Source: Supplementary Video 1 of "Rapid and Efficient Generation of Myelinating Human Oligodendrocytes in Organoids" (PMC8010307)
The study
The authors develop a culture protocol for making brain organoids from human induced pluripotent stem cells (WTC line, engineered with an mMaple reporter at the SOX10 gene), and examine which neural and glial cell types arise in them.

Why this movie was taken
It documents an early step of the protocol. Stem cells were treated for 3 days with two SMAD-pathway inhibitors (SB431542 and LDN193189) to induce neuroectodermal (hNEct) cells growing as flat colonies. The colonies were gently detached with dispase and moved to an ultra-low-attachment dish, where they were filmed. Single-panel, greyscale brightfield live imaging, apparently with the automated JuLi Stage system; no fluorescent marker is shown. Images were captured every 5 min. The file has 296 frames; no clock or scale bar is visible in the frames supplied, and the total duration is not stated, so real time per video frame is not certain.

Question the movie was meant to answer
What happens to the shape, size and outline of a detached hNEct colony when it is kept without attachment, and over what time?

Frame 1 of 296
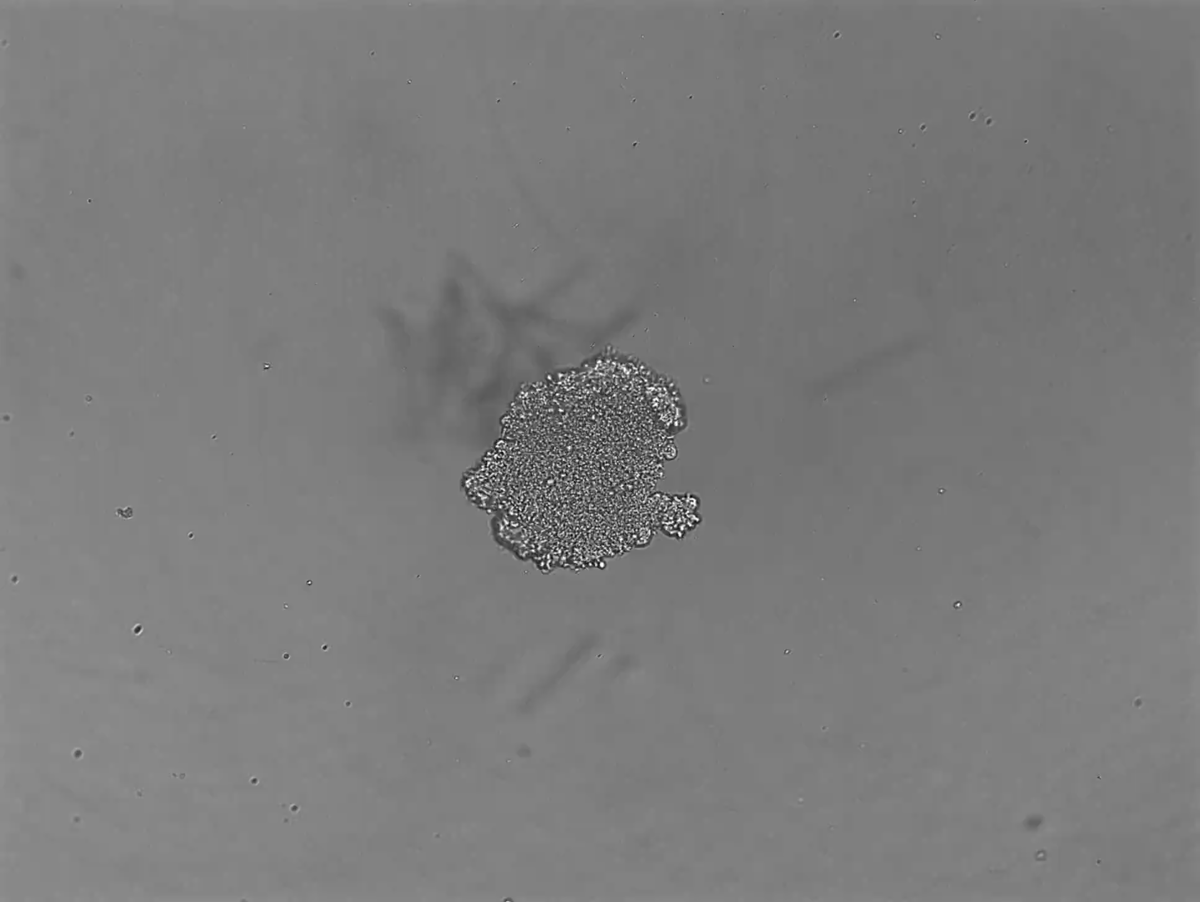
This is a sheet of human neuroectodermal cells that has just lost its substrate, and the movie asks what shape it takes when only its own cells hold it together. Three days of SB431542 (blocking activin/nodal/TGF-β receptors) and LDN193189 (blocking BMP receptors) push pluripotent cells toward neural ectoderm, which grows as an epithelium. In such epithelia, cadherin junctions link the cells and actomyosin pulls on those junctions, while integrin attachments to the matrix resist the pull and keep the sheet spread. Dispase cuts mainly matrix proteins such as fibronectin and collagen IV, so it can free a colony without separating its cells. On an ultra-low-attachment surface, that tension should have little to oppose it.

For now the colony still keeps much of its flat form. Its interior is finely and evenly textured and lets light through, as expected of a thin, tightly packed layer. The margin is ragged, with rounded cells protruding and a small lobe joined by a narrow neck. Several stretches of the rim look thicker and coarser than the centre; there the edge has probably begun to curl or its cells have rounded up after losing matrix contact, though one frame cannot separate these.

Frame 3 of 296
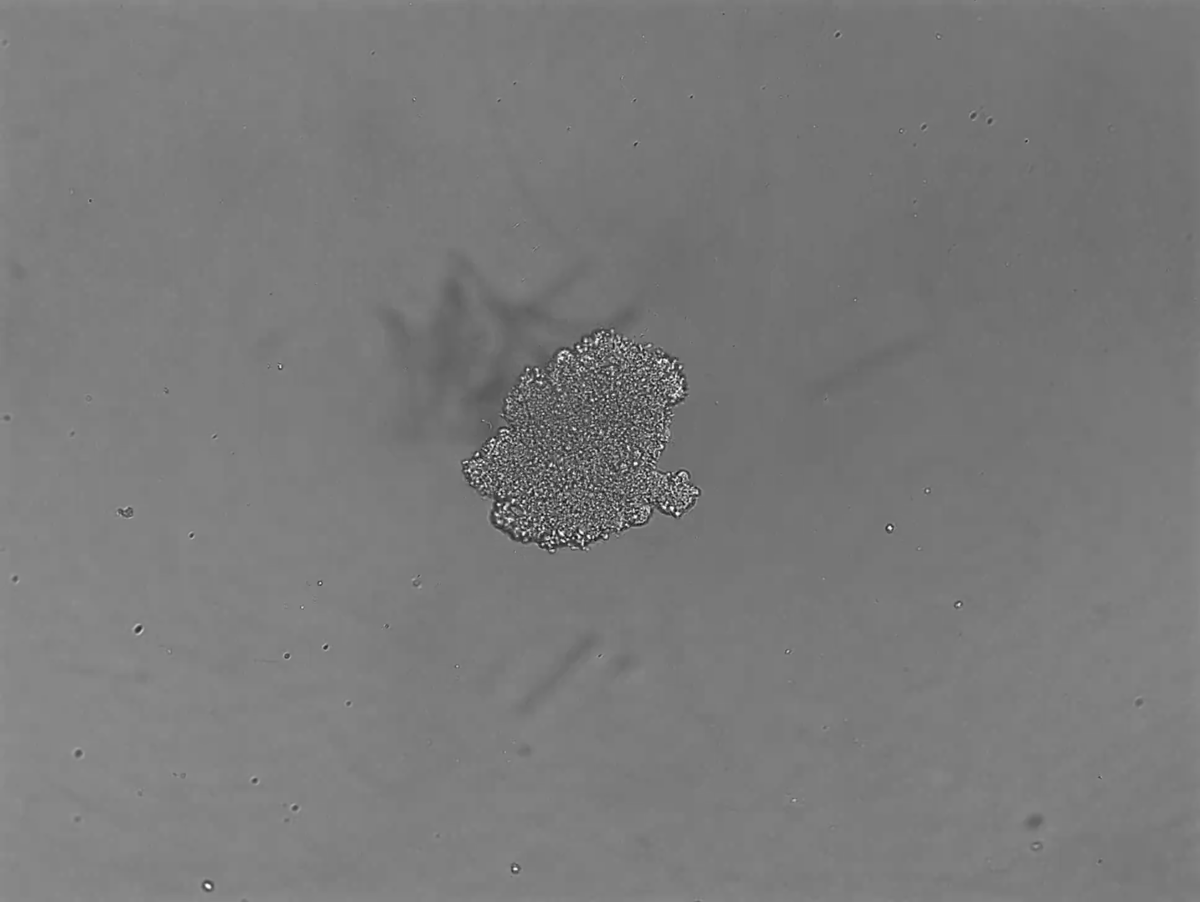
The colony is confirmed to be unattached: it drifts as one piece past the stationary shadows of the dish, and the small lobe travels with it, so the cell-cell junctions are holding while nothing anchors the sheet below. Its overall span hardly changes, so strong compaction has not yet begun.

What changes is the margin. The flank opposite the small lobe was fairly continuous and now has notches between rounded bulges, and the interior looks somewhat coarser. Probably groups of edge cells, no longer held out by integrin attachments, are rounding and pulling together at slightly different rates, so the rim gathers into lobes before the whole sheet contracts. A slight tilt of the floating sheet could contribute to the same look.

The thick band along the far rim has become less distinct, which weakens my suggestion of a stable inward curl there; a loose fold opening or a shift in focus fits as well.

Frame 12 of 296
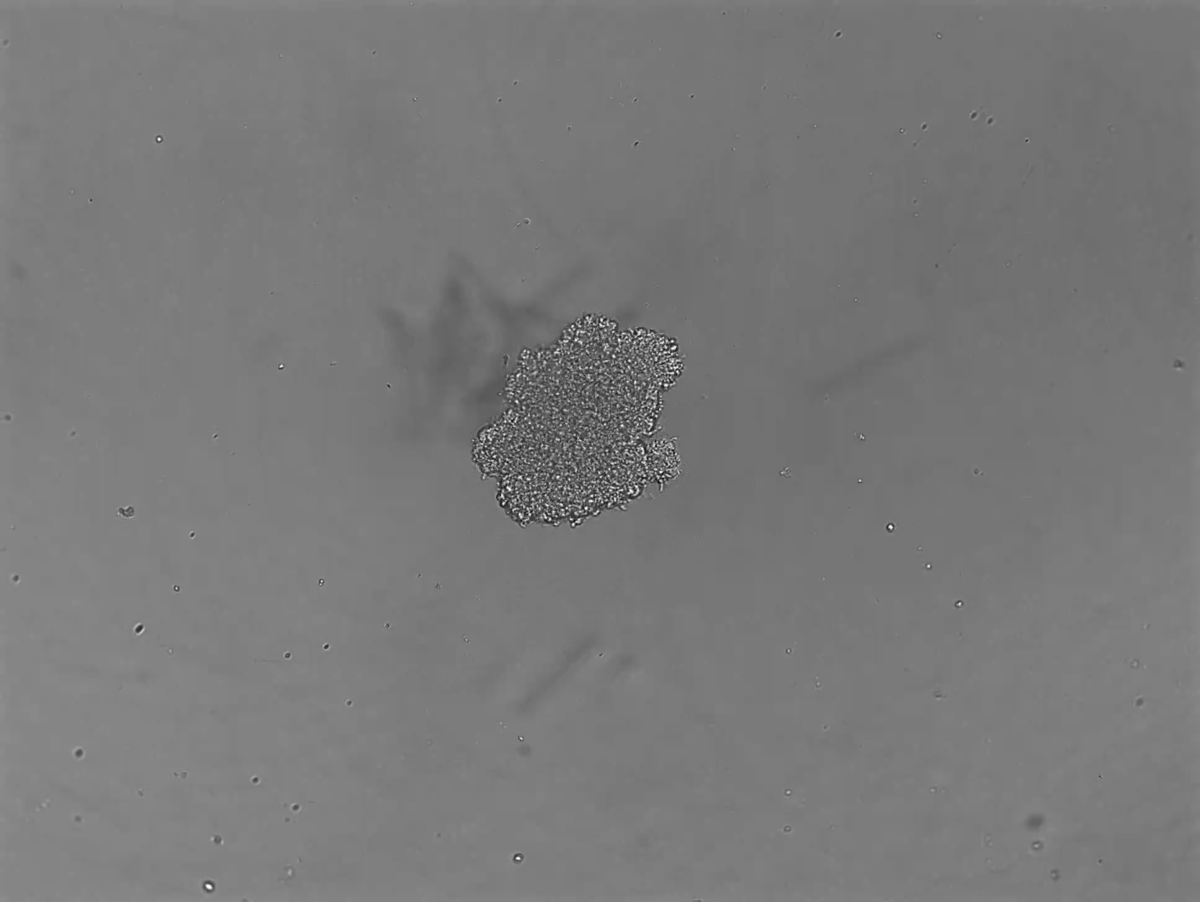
The colony is now beginning to draw itself in, and its projections move first. The small lobe, which hung from a narrow neck, is pulled against the main body early in the interval and stays there. The pointed corner on the opposite flank then blunts into a rounded bulge. The sheet becomes roughly a tenth narrower along the line joining these two projections but hardly shorter across it. Tilt could mimic some narrowing, but not easily the loss of the neck.

Actomyosin tension passed through the cell-cell junctions probably drives this. A thin neck or tip has few neighbours to resist the pull, and closing a gap lets cells exchange free surface for adhesive contact. The lobe may be fusing or just folding against the body; brightfield cannot tell.

The outline is not smoothing everywhere: a notch between two lobes at the far rim has deepened, supporting uneven, local gathering of edge cells. The interior still transmits light, so the colony has not yet thickened much.

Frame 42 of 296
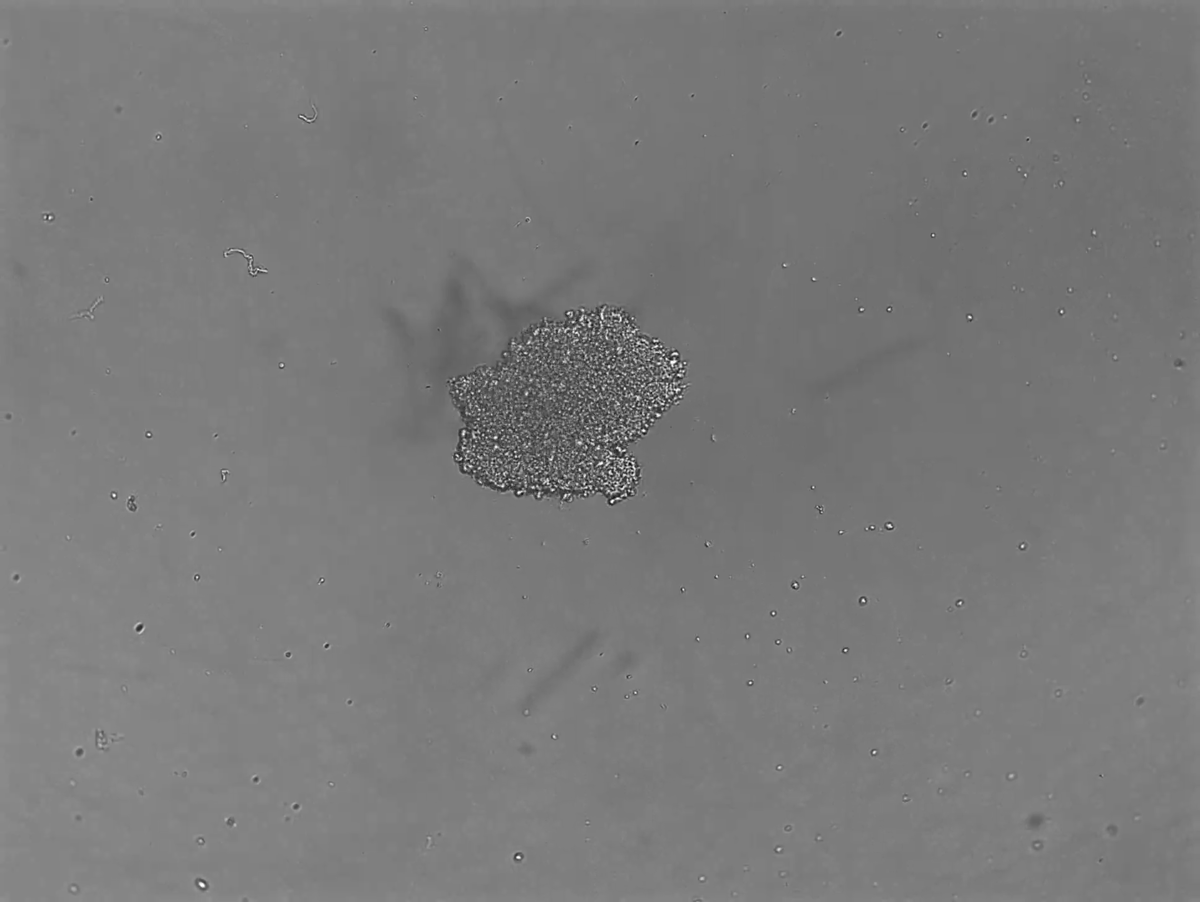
The colony stops drawing in and begins to spread slightly again while it remodels its edge. Its projected area reaches a low soon after the interval starts, then recovers by about 4%. It also turns about 20 degrees as one body, so part of the apparent change in outline is passive rotation. The earlier narrowing was therefore a brief recoil and did not lead straight into compaction. Probably the tension freed by detachment was partly spent, and cells or small folds at the margin then relaxed; slow flattening of a slightly tilted sheet could contribute.

Real changes remain once the turn is allowed for. The stepped flank between the far rim and the side bulge fills into a gentler curve, and the notch in the far rim becomes shallower. The small lobe first lies pressed against the body, then its cleft opens again on one side while the base on the other stays broad. Contact is thus real but partial, as expected if cadherin contacts form first where the surfaces are pressed together and have not yet sealed the seam.

Rounded cells bead the rim more distinctly, but the translucent interior suggests little thickening. If each frame is one capture, this took about 2.5 hours.

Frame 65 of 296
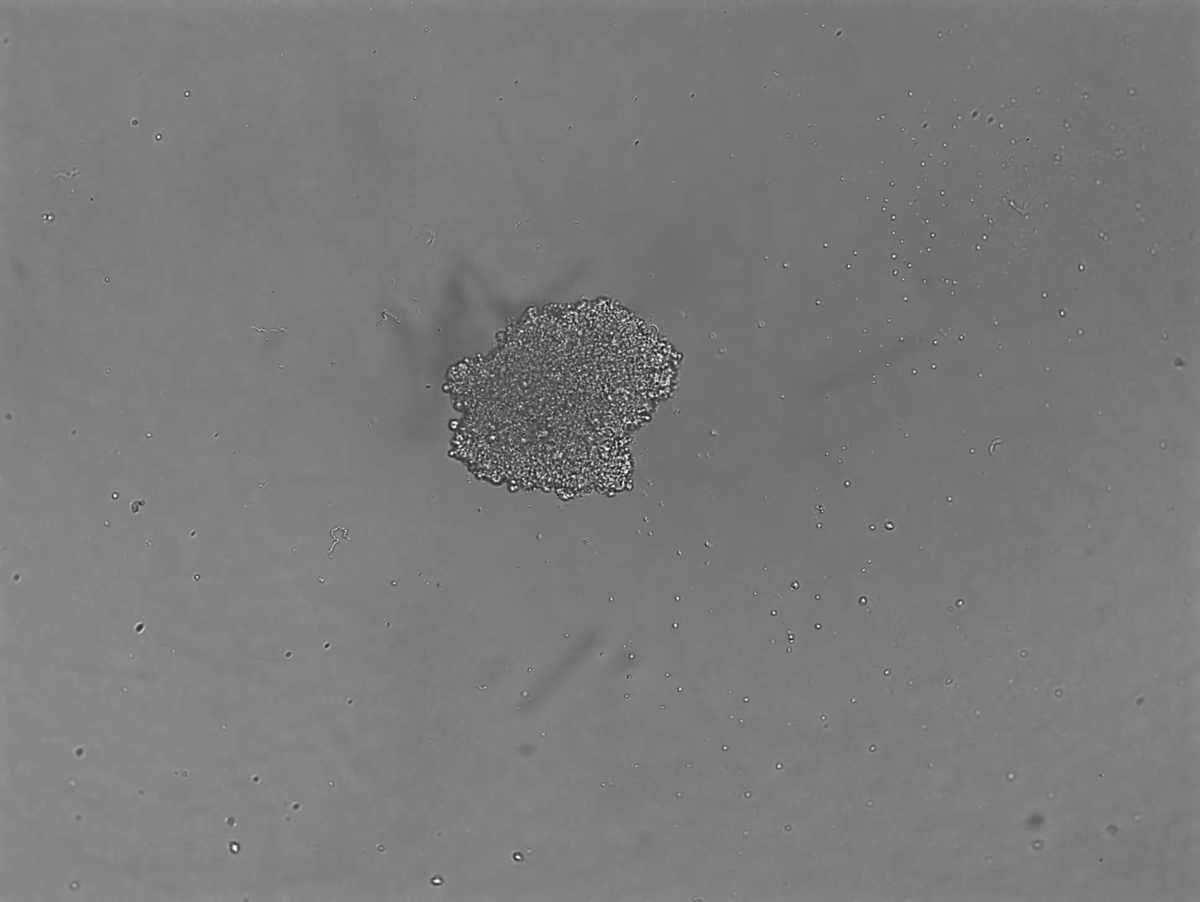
The colony absorbs its small lobe while the whole sheet spreads slightly. The deep cleft that remained beside the lobe fills progressively from its inner end, so the lobe now forms a squared shoulder on the body with no textural boundary between them. Because the colony has almost stopped turning, rotation cannot explain this, and the gradual change strengthens the case for adhesion over folding. Cells facing each other across the cleft probably form new cadherin contacts from its apex outward, while cortical tension draws the concave margin out.

On the opposite flank, the pointed corner rounds into a blunt bulge, yet the indentation beside it persists between beads of rounded cells. Remodelling therefore remains patchy.

The colony is not compacting: its projected area rises by about 5%, mostly through its short axis, more than filling the cleft would be expected to add. The sheet probably keeps relaxing after its early recoil, with cells flattening or rim folds opening, though settling to a flatter position is possible. Local adhesion can thus reshape the outline while the sheet as a whole is loosening. At one capture per frame, this took just under two hours.

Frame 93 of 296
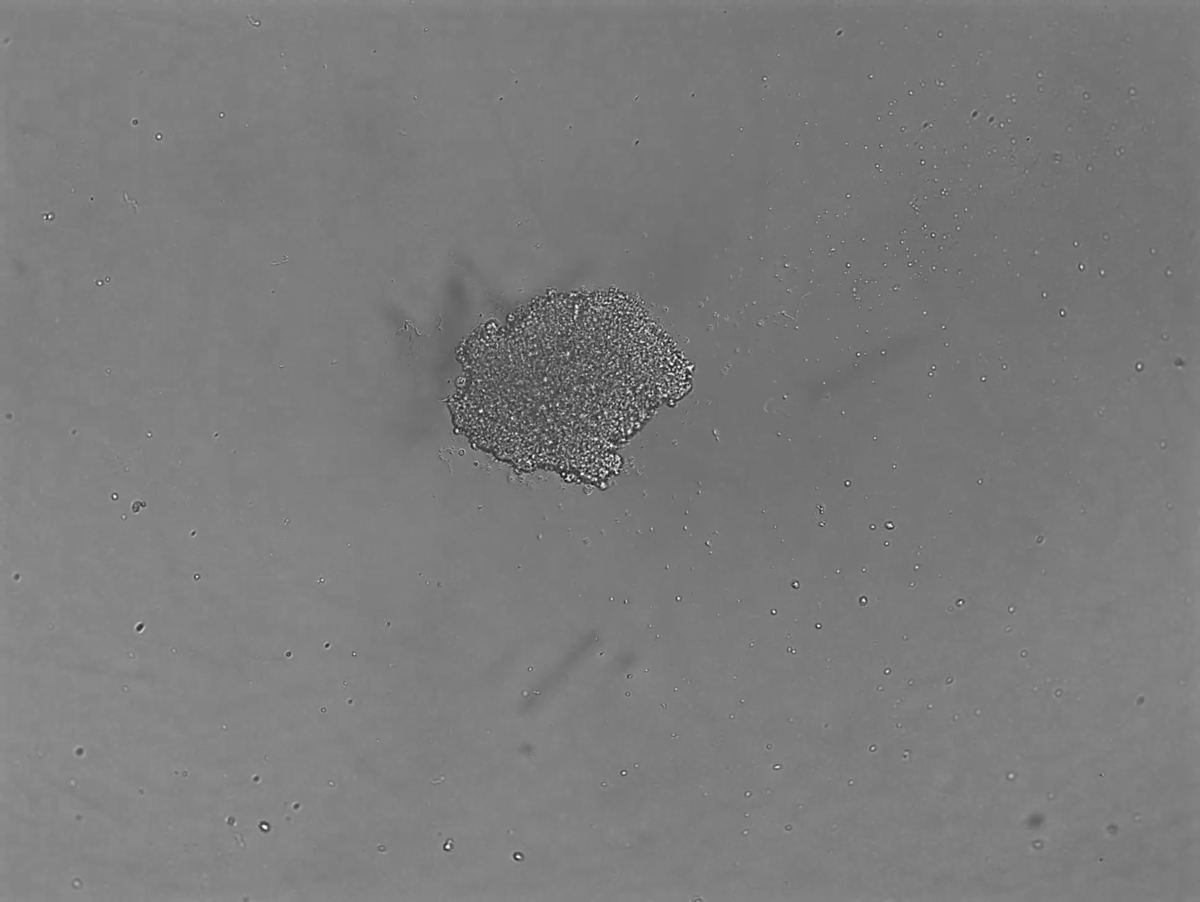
The colony smooths its rim while its slow spreading ends and contraction begins. Its projected area peaks about half an hour into the interval, then falls by about 3%, a shift too small to change the broad form of the sheet. Many of the rounded cells that beaded the margin no longer protrude, and the outline becomes a finer, more continuous line, mostly in the second half. Rim cells are probably widening their contacts with neighbours and being drawn into the epithelium as edge tension shortens the margin.

The indentation that persisted at the blunt corner opposite the lobe stays open at first, then fills almost completely after a delay. The old lobe is absorbed further: the flank beside it straightens, leaving a narrower shoulder and a small notch.

The colony also leaves material behind. Small particles multiply just outside the rim while the open dish gains none, and a rounded body emerging from under the margin stays in place as the margin withdraws. These are probably shed cells, fragments or residual matrix rather than drifting debris; brightfield cannot tell which. The interior stays translucent. At one capture per frame, this took about 2.3 hours.

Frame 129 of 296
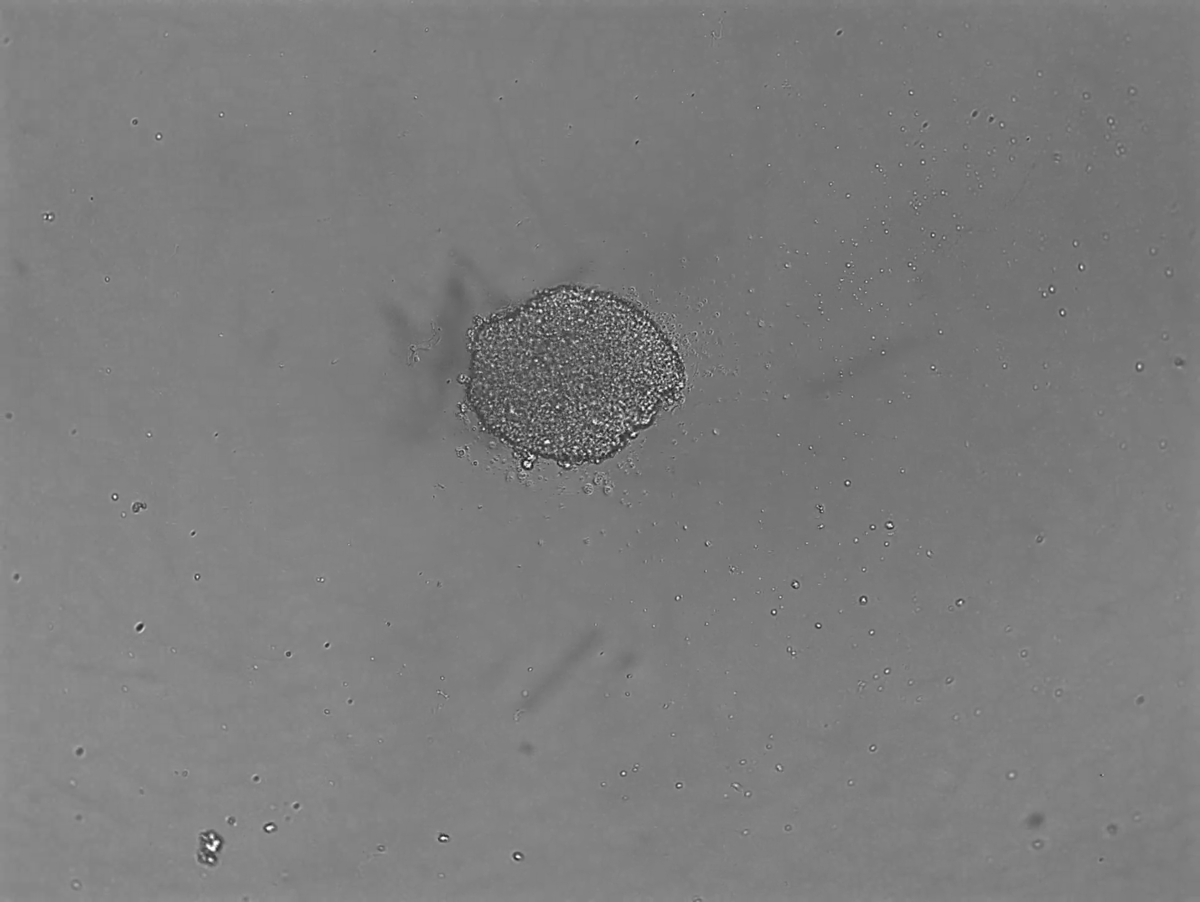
The colony is now compacting as a whole as well as repairing its edge. Its greatest and smallest spans both fall by 8-9%, mostly in the first half of the interval, then it rounds into a nearly smooth oval. Its area falls by only about a tenth, because filled concavities offset part of the lost span. Shortening along both directions makes tilt an unlikely explanation.

The last shoulder of the old lobe merges into the body and the concavity beside it flattens, while the shallow concavity on the far flank bulges outward. Actomyosin tension around the margin probably acts like a drawstring while cells widen their adhesive contacts, which minimises exposed edge. A shallow notch with rounded cells remains farther along the same flank, between the former lobe and the pointed end.

A darker, more continuous band now lines much of the rim, suggesting a thicker, steeper edge that refracts more light. The interior still transmits light, so thickening probably starts at the margin. Small particles and rounded bodies stay just outside the retreating rim; some may be shed cells, but they look too few to explain the shrinkage. At one capture per frame, this took about three hours.

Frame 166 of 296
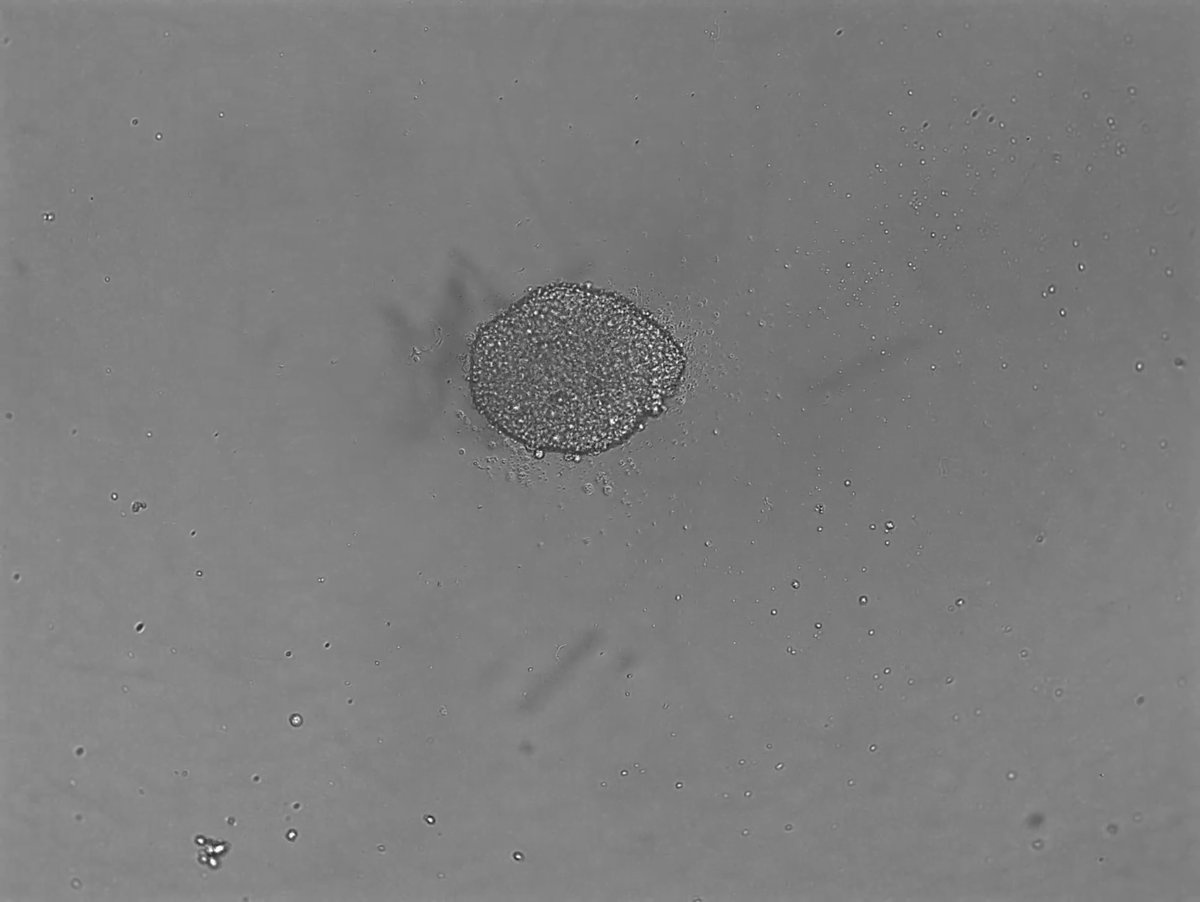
The colony is consolidating its edge while compaction slows. Its long axis shortens by only about 1%, its short axis by about 2% and its area by about 4%, compared with a tenth in area before. Once the easy folds and gaps are gone, further shrinkage probably requires cells to exchange neighbours and stack into a thicker body, since their volume is roughly conserved.

The flank opposite the old lobe smooths most. Its protruding rounded cells disappear from the outline and its slight flattening rounds out behind a more even dark rim, as expected if edge cells are integrated under tension; shedding of a few is also possible. The rim on the adjoining side draws away from particles that stay in place, showing true retreat.

Repair on the flank between the old lobe and the pointed end reverses. Its notch nearly closes in the first half behind an almost straight, dark rim. Then bright, rounded cells appear within the margin and bulge outward beside a renewed notch. Probably crowded, poorly joined or dying cells are being squeezed out as the neighbouring rim tightens, though brightfield cannot show their state. The interior still transmits light, so this is not yet a sphere after about three more hours, at one capture per frame.

